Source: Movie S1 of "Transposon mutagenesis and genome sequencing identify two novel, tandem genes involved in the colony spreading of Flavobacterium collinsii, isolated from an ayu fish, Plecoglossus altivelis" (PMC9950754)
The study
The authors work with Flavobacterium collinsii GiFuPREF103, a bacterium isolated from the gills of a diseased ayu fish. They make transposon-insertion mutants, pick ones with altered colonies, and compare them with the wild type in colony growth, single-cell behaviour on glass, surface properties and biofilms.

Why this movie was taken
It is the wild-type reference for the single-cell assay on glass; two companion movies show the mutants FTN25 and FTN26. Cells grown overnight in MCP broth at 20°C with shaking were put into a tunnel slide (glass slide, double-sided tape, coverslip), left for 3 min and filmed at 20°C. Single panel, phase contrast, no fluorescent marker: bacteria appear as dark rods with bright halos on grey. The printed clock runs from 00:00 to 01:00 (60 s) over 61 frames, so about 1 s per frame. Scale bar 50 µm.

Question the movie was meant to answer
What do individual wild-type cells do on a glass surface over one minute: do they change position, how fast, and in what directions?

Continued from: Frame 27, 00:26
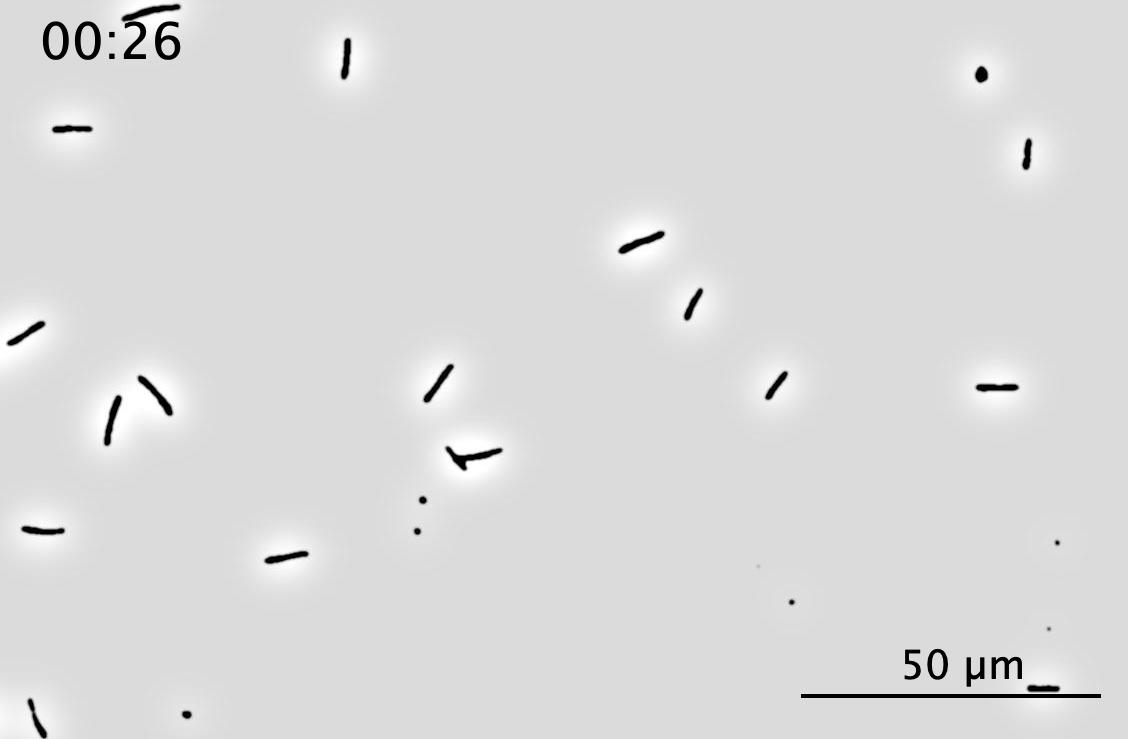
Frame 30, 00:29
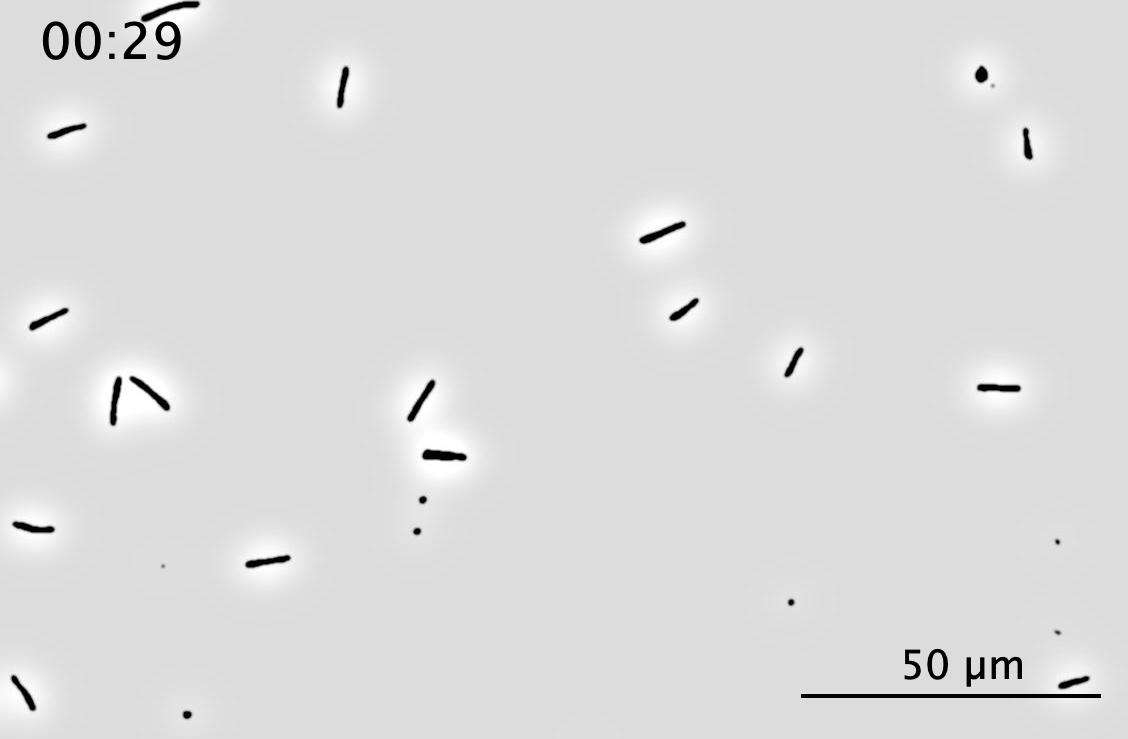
The stall at the collision was brief. The longer rod beside the two dots regains about 2 µm/s while the short cell rotates against it. Their axes close from a wide angle at 00:26 to nearly parallel by 00:29, and the pair lies flank to flank. Probably the long rod's thrust levers the short cell round, since rods pushed together tend to align, though the short cell's own adhesins could contribute. Overlapping outlines hide whether the short cell is carried along or gliding itself.

Elsewhere, cells change speed without contact. The uppermost central rod slows from about 2 to 0.5 µm/s, while the rod just below it turns about 30° to its right but travels under 2 µm, again trading advance for rotation. The lower-right member of the group holds about 1.6 µm/s. The horizontal rod left of the dots reverses once more and glides roughly 3 µm back the way it came. The longer far-right rod rocks about 1 µm back and forth without net travel, possibly from balanced or weak adhesin grip.

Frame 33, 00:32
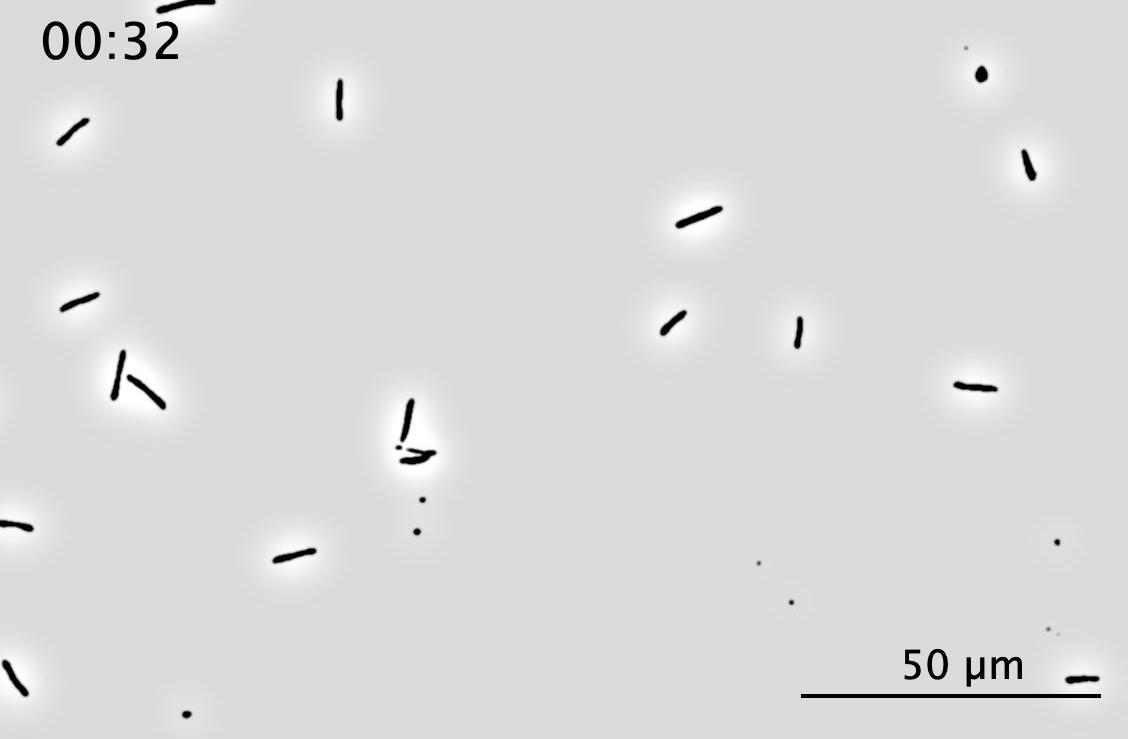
The flank-to-flank contact beside the two dots has not trapped either cell. The pair glides about 4 µm in 3 s along its own long axis, in the direction the longer rod was already travelling, while its shared outline separates into two offset bodies. The long rod's thrust probably drives this, but the short cell could be gliding itself or being dragged. The broken outline is most likely overlapping halos, not fragmentation. A third rod glides toward them at about 1.3 µm/s, turns nearly 20° to its left and ends within 1 to 2 µm.

Slow phases elsewhere are also temporary. The uppermost central rod recovers to about 2.2 µm/s, while the rod below glides in nearly the opposite direction at 1 µm/s. The longer far-right rod, without net travel before, now makes 1.3 µm/s, which favours a passing loss of net grip over motor failure.

In the left-hand pair, the upright rod speeds up from about 1.2 to 1.7 µm/s as it slides past its neighbour's tip, while that neighbour only rocks within about 1 µm, so near-contact alone does not halt or drag a cell.

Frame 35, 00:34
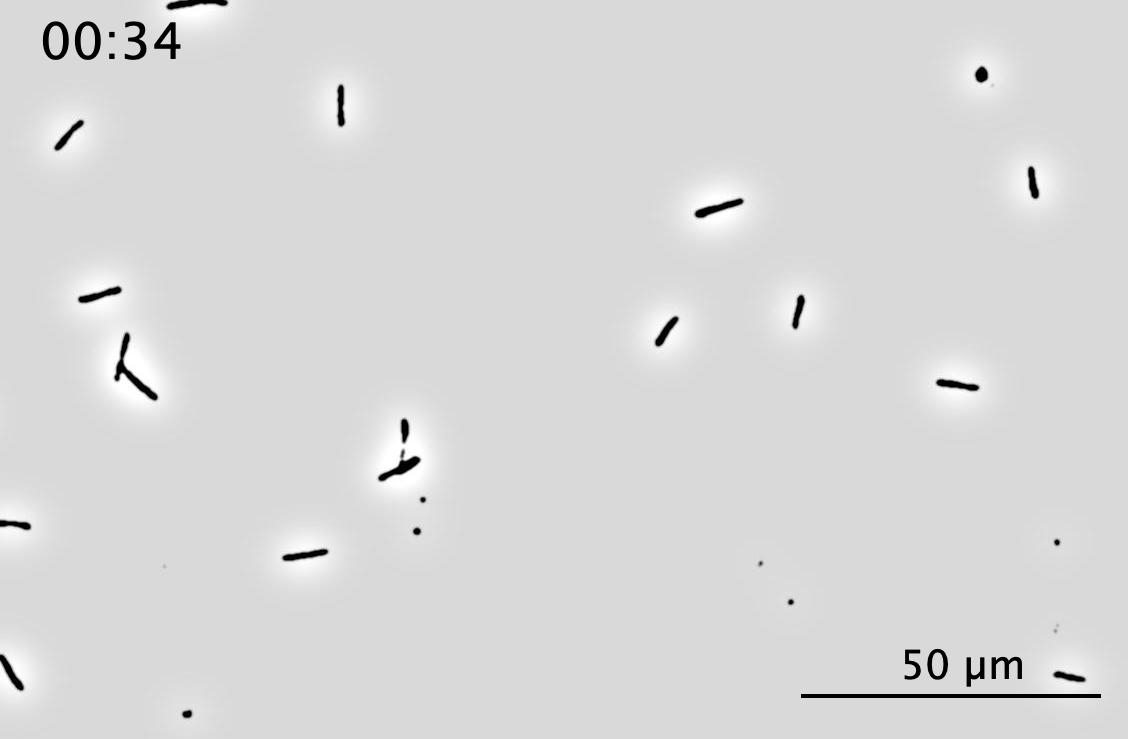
The wild-type cells keep gliding through crowding. Beside the two dots, the third rod advances at about 1.7 µm/s and reaches the flank of the paired cells by 00:34. The pair first slides mostly along its own axis, then, as the third rod arrives, pivots about 15° and shifts in that rod's direction of travel. A push from the newcomer could explain this change, but the pair's own adhesins could also produce it. The rod has probably not shortened or broken; overlapping halos erase its lower half.

In the left-hand pair, the neighbour that had barely moved now advances about 2 µm, tip first, into the upright rod's flank. The upright rod still makes about 1.5 µm/s, so contact does not stop it.

Isolated cells keep their own rhythm: the uppermost central rod runs at about 1.9 µm/s and the longer far-right rod at 1.5 µm/s. The horizontal rod left of the dots covers about 1.5 µm in the first second, then nearly stalls with no neighbour nearby.

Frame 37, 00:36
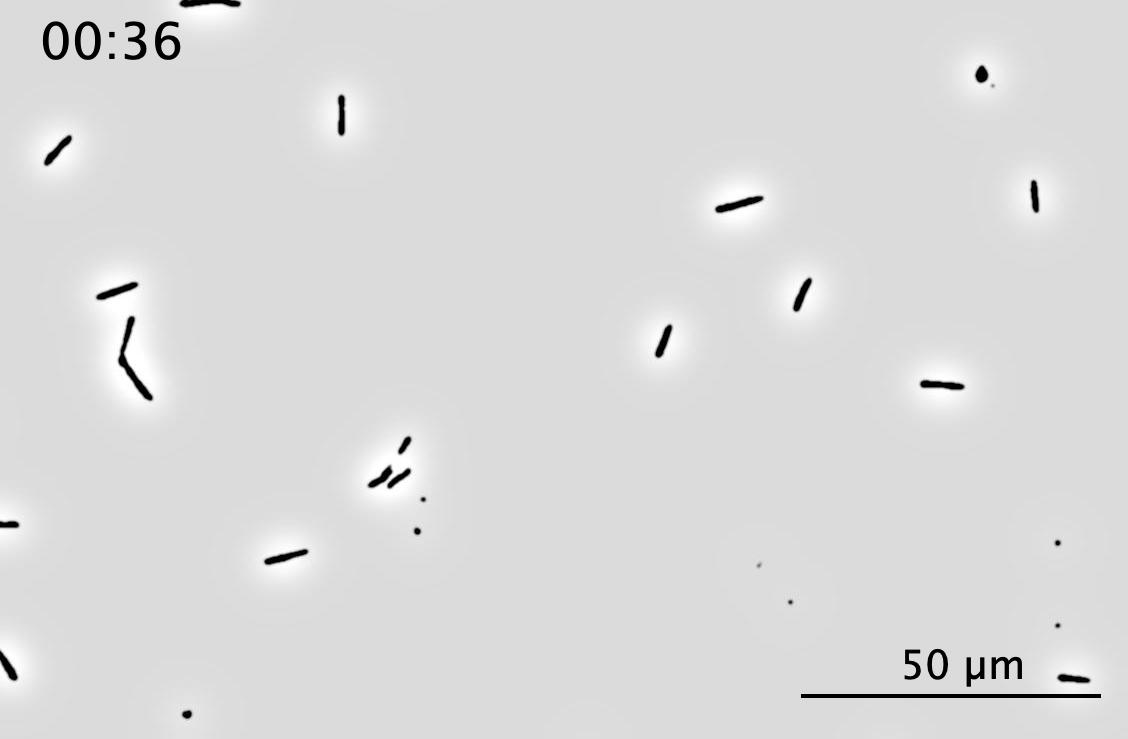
The cells beside the two dots are turning into line with one another as they push through contact. The incoming third rod keeps gliding at about 1.5 µm/s while its axis swings nearly 30°. The pair it struck rotates about 10° the opposite way, toward it, so the angle between them narrows from roughly 60° to 20°. This repeats the alignment after the earlier collision and fits thrust against a neighbour's flank being converted into torque, although each cell's own adhesins could contribute. Overlapping halos probably split the outlines, so the pieces are not newly divided cells.

In the left-hand pair, the upright rod advances about 1.4 µm/s until its rear reaches the neighbour's tip. The neighbour pivots about 12° with its far end almost fixed, so its tip is either pulled along by brief adhesion or steered by its own thrust.

Away from contacts, the horizontal rod left of the dots leaves its stall by reversing, at about 1.6 µm/s, and the upright rod high in the left half barely moves, then reaches about 1.4 µm/s, again suggesting temporary stalls.

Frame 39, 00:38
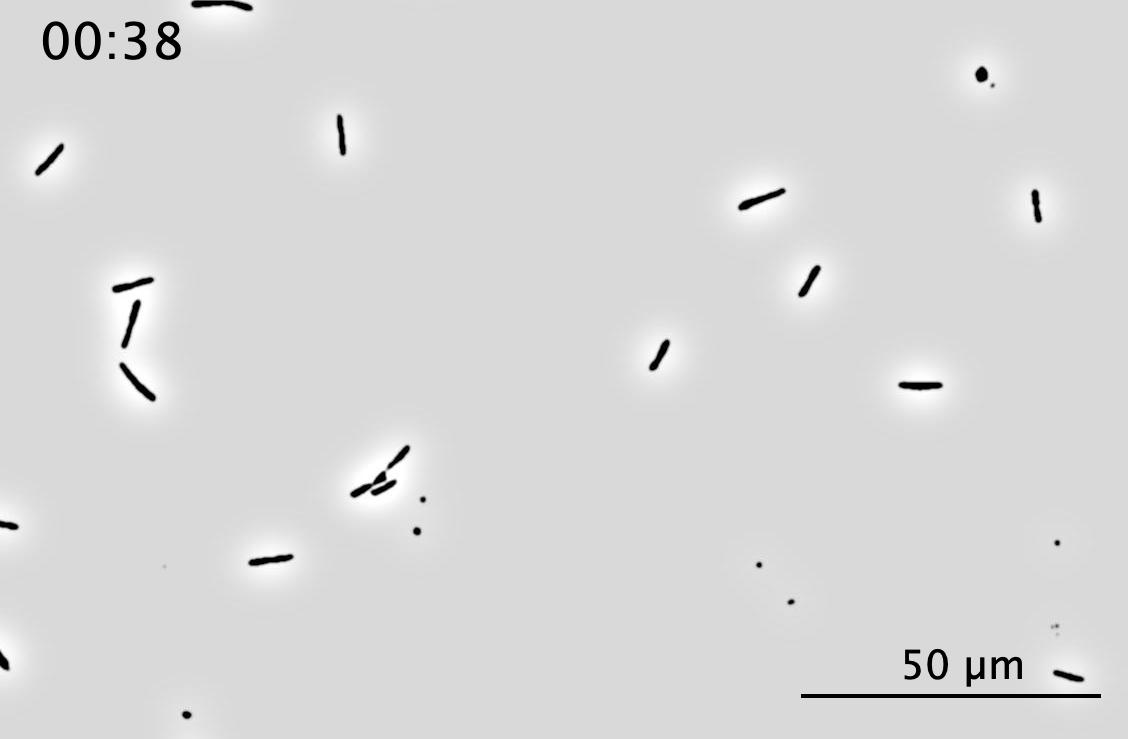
The left-hand pair now separates cleanly, so its contact left no lasting bond. The upright rod keeps gliding at about 1.3 µm/s and opens a gap of nearly 3 µm, while its neighbour stays almost in place and swings only about 5°. The neighbour is not dragged along, so any adhesion between them was weak or brief. The upright rod's leading pole is now within about 2 to 3 µm of the rod ahead, which crosses its path at about 1.4 µm/s.

Beside the two dots, the two lower bodies travel the same way instead of jamming, advancing about 3 µm (1.6 µm/s) while turning 10 to 15° together. The third rod pushes on another 2 µm until 00:37, then its rear edges back almost 1 µm, so its thrust against them is fading or reversing. Each cell may be gliding itself or being pushed; overlapping halos make individual outlines uncertain.

The isolated runners keep their leading poles. The uppermost central and longer far-right rods make about 1.8 µm/s in opposite directions, and the upright rod high in the left half now makes 1.6 to 1.7 µm/s, confirming its stall was temporary.

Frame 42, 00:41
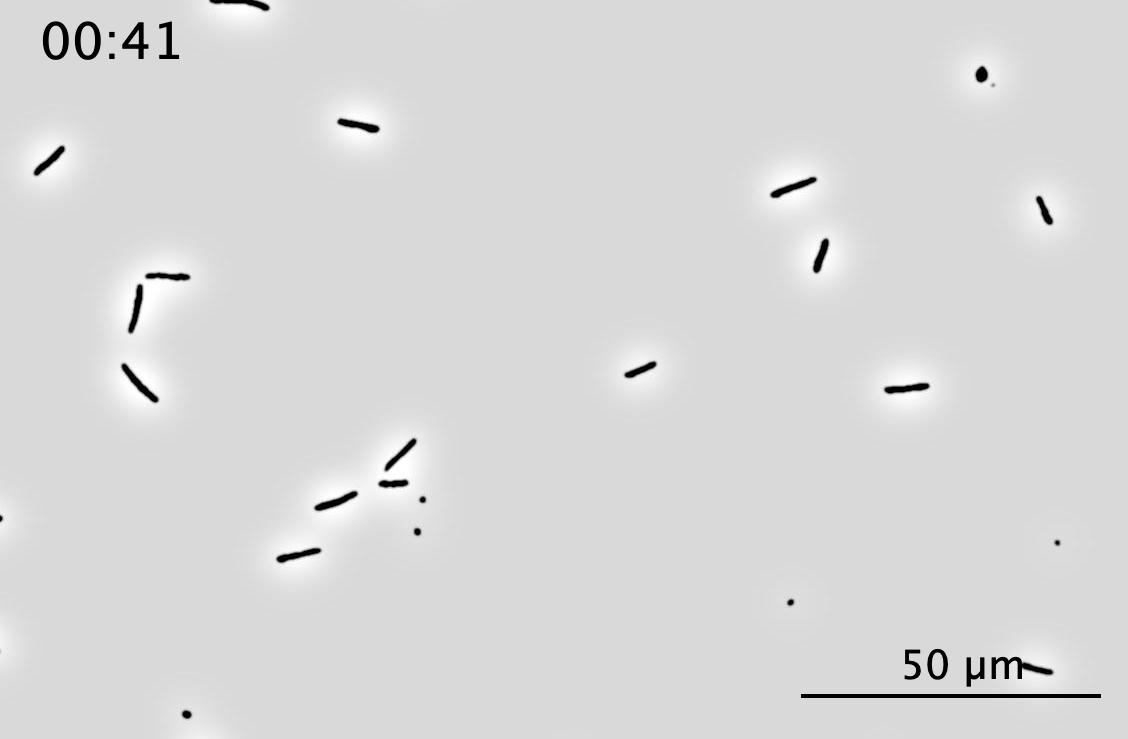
The clustered cells now come apart, so even a three-cell collision formed no lasting aggregate. The leading long rod beside the two dots glides out at about 2 µm/s, while the short cell shifts nearly 2 µm the opposite way and turns about 25° behind it. The third rod also reverses, backing out about 2 µm by 00:40 before edging forward again. Departures in opposite directions argue against simple carriage by one strong cell. Three complete rods emerge, supporting overlapping halos over fragmentation.

The upright rod high in the left half abruptly stops running and pivots about its upper pole: the other pole swings some 60° within a second, then another 15° before it stalls. Probably adhesion near one pole holds while adhesins elsewhere pull sideways. No neighbour is near, so this reorientation needs no collision.

A milder version is the short rod left of the central group, which slows from about 1.8 to 1.2 µm/s as it turns about 30°. In the left-hand group, the rod ahead clears the upright rod's path at 2 µm/s without touching it.

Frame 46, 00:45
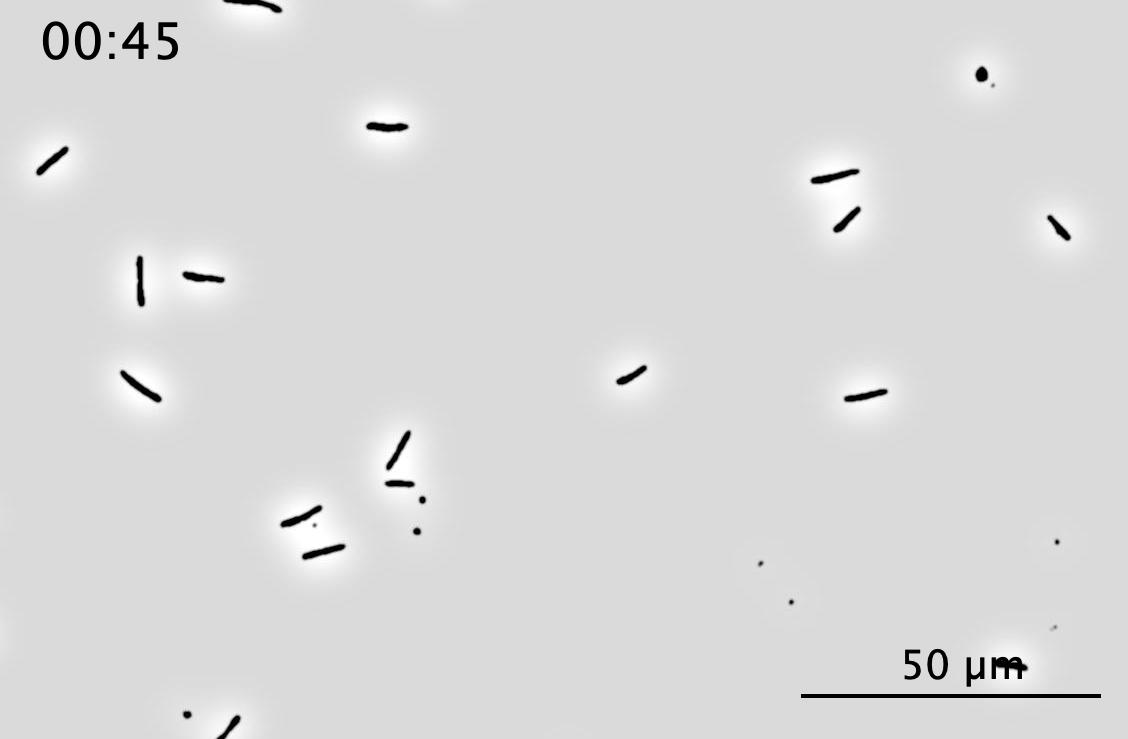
The cells reverse both with and without contact. The short rod left of the central group, after its turn, backs up about 1.3 µm within a second, pauses, then resumes its original course at about 1.6 µm/s; the upper-left rod also runs about 2 µm out and returns. Both are isolated, so switching again looks internal, probably a change in which adhesins grip best. Beside the two dots, the upper rod slides about 1.5 µm until its tip touches the short cell, then withdraws within a second. Contact may have helped, but the timing could be coincidental.

The once-upright rod high in the left half now leaves along its new axis at about 1.2 µm/s, so its pivot set a new heading.

Turning need not cost speed: in the upper right, the shorter of two neighbouring rods bends about 30° to its right yet keeps about 1.8 µm/s, so slowing during rotation is not a general rule. The short far-right rod bends about 20° left at 0.9 µm/s, again showing no shared bias.

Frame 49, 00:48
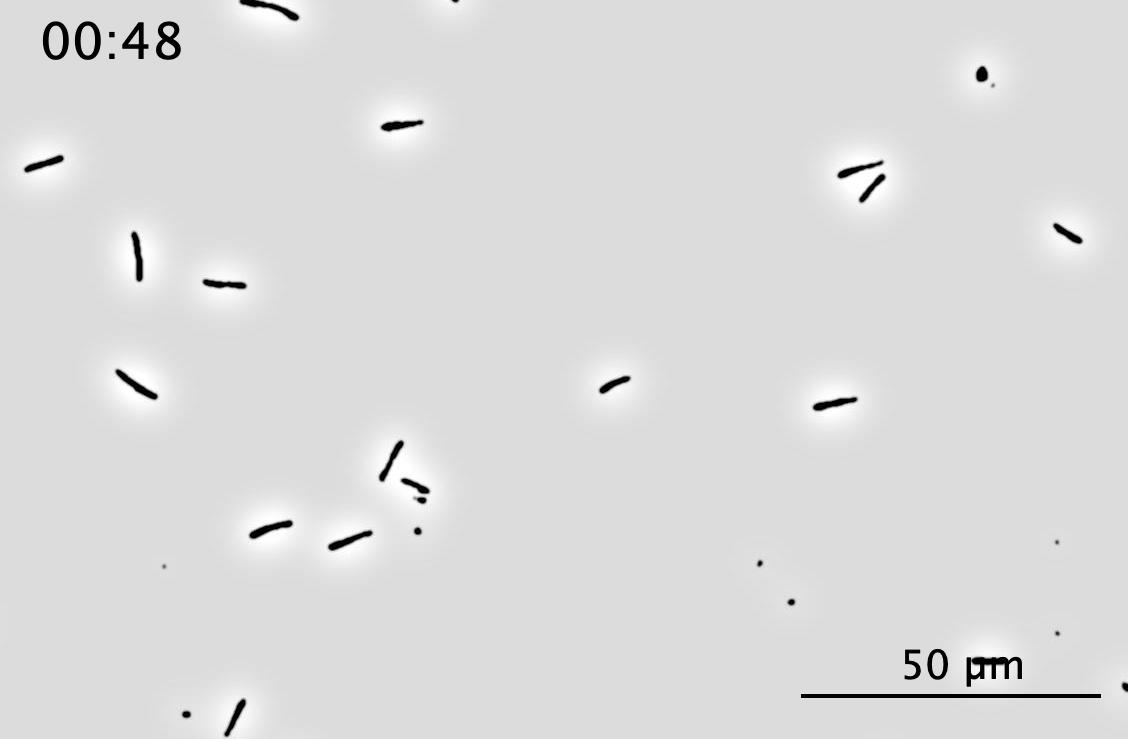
The traffic beside the two dots clears, and the two cells there start moving in the same second. Until 00:46 the upper rod is still and the short cell barely creeps. By 00:47 the short cell has slid about 1.3 µm toward the upper dot and turned roughly 20° to its right, while the upper rod resumes gliding toward its lower pole at about 1 µm/s, past the place just vacated. This makes contact a more plausible reason for the rod's earlier withdrawal, though independent switching could give the same timing.

Nearness alone still slows nobody. The two rods to their left slide past each other in opposite directions at about 1.9 and 1.6 µm/s. In the upper right, the shorter rod holds about 2.2 µm/s as its leading tip closes to roughly 2 µm from its neighbour's.

Isolated cells, by contrast, slow unprompted. The short rod left of the central group drops from about 1.6 to 0.5 µm/s, and the diagonal rod at left moves under 1 µm, probably from weak or opposing adhesin grip.

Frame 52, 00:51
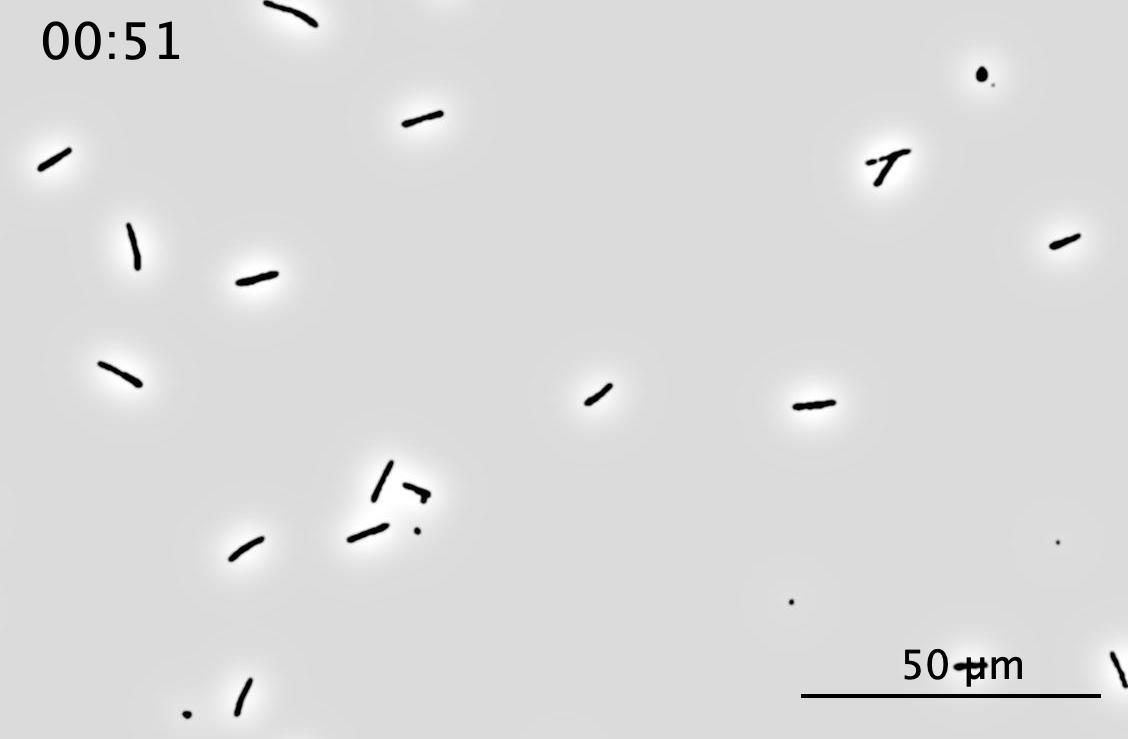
The upper-right pair now meets, and contact affects its two cells unequally. By 00:50 the shorter rod's leading tip reaches the longer rod's flank; its visible rear advances about 2.3, then 1.2, then almost 0 µm in successive seconds. The longer rod holds about 1.7 µm/s throughout. Probably the shorter cell's thrust is blocked by its neighbour, or its adhesins lose net grip; this is a stall with no clear recoil. The broken outline where they cross is probably overlapping halos.

The isolated short far-right rod turns without a collision. It swings about 50° in 3 s while its inner pole sweeps around an almost fixed outer pole, repeating the earlier pivot and again suggesting adhesion near one end.

Other isolated cells regain speed: the short rod near the centre restarts at about 1.5 µm/s and the diagonal rod at left at 1.2 µm/s. The short rod-like cell at left rises from about 1.3 to 2.3 µm/s while bending nearly 20° left, so net thrust can grow during a turn.

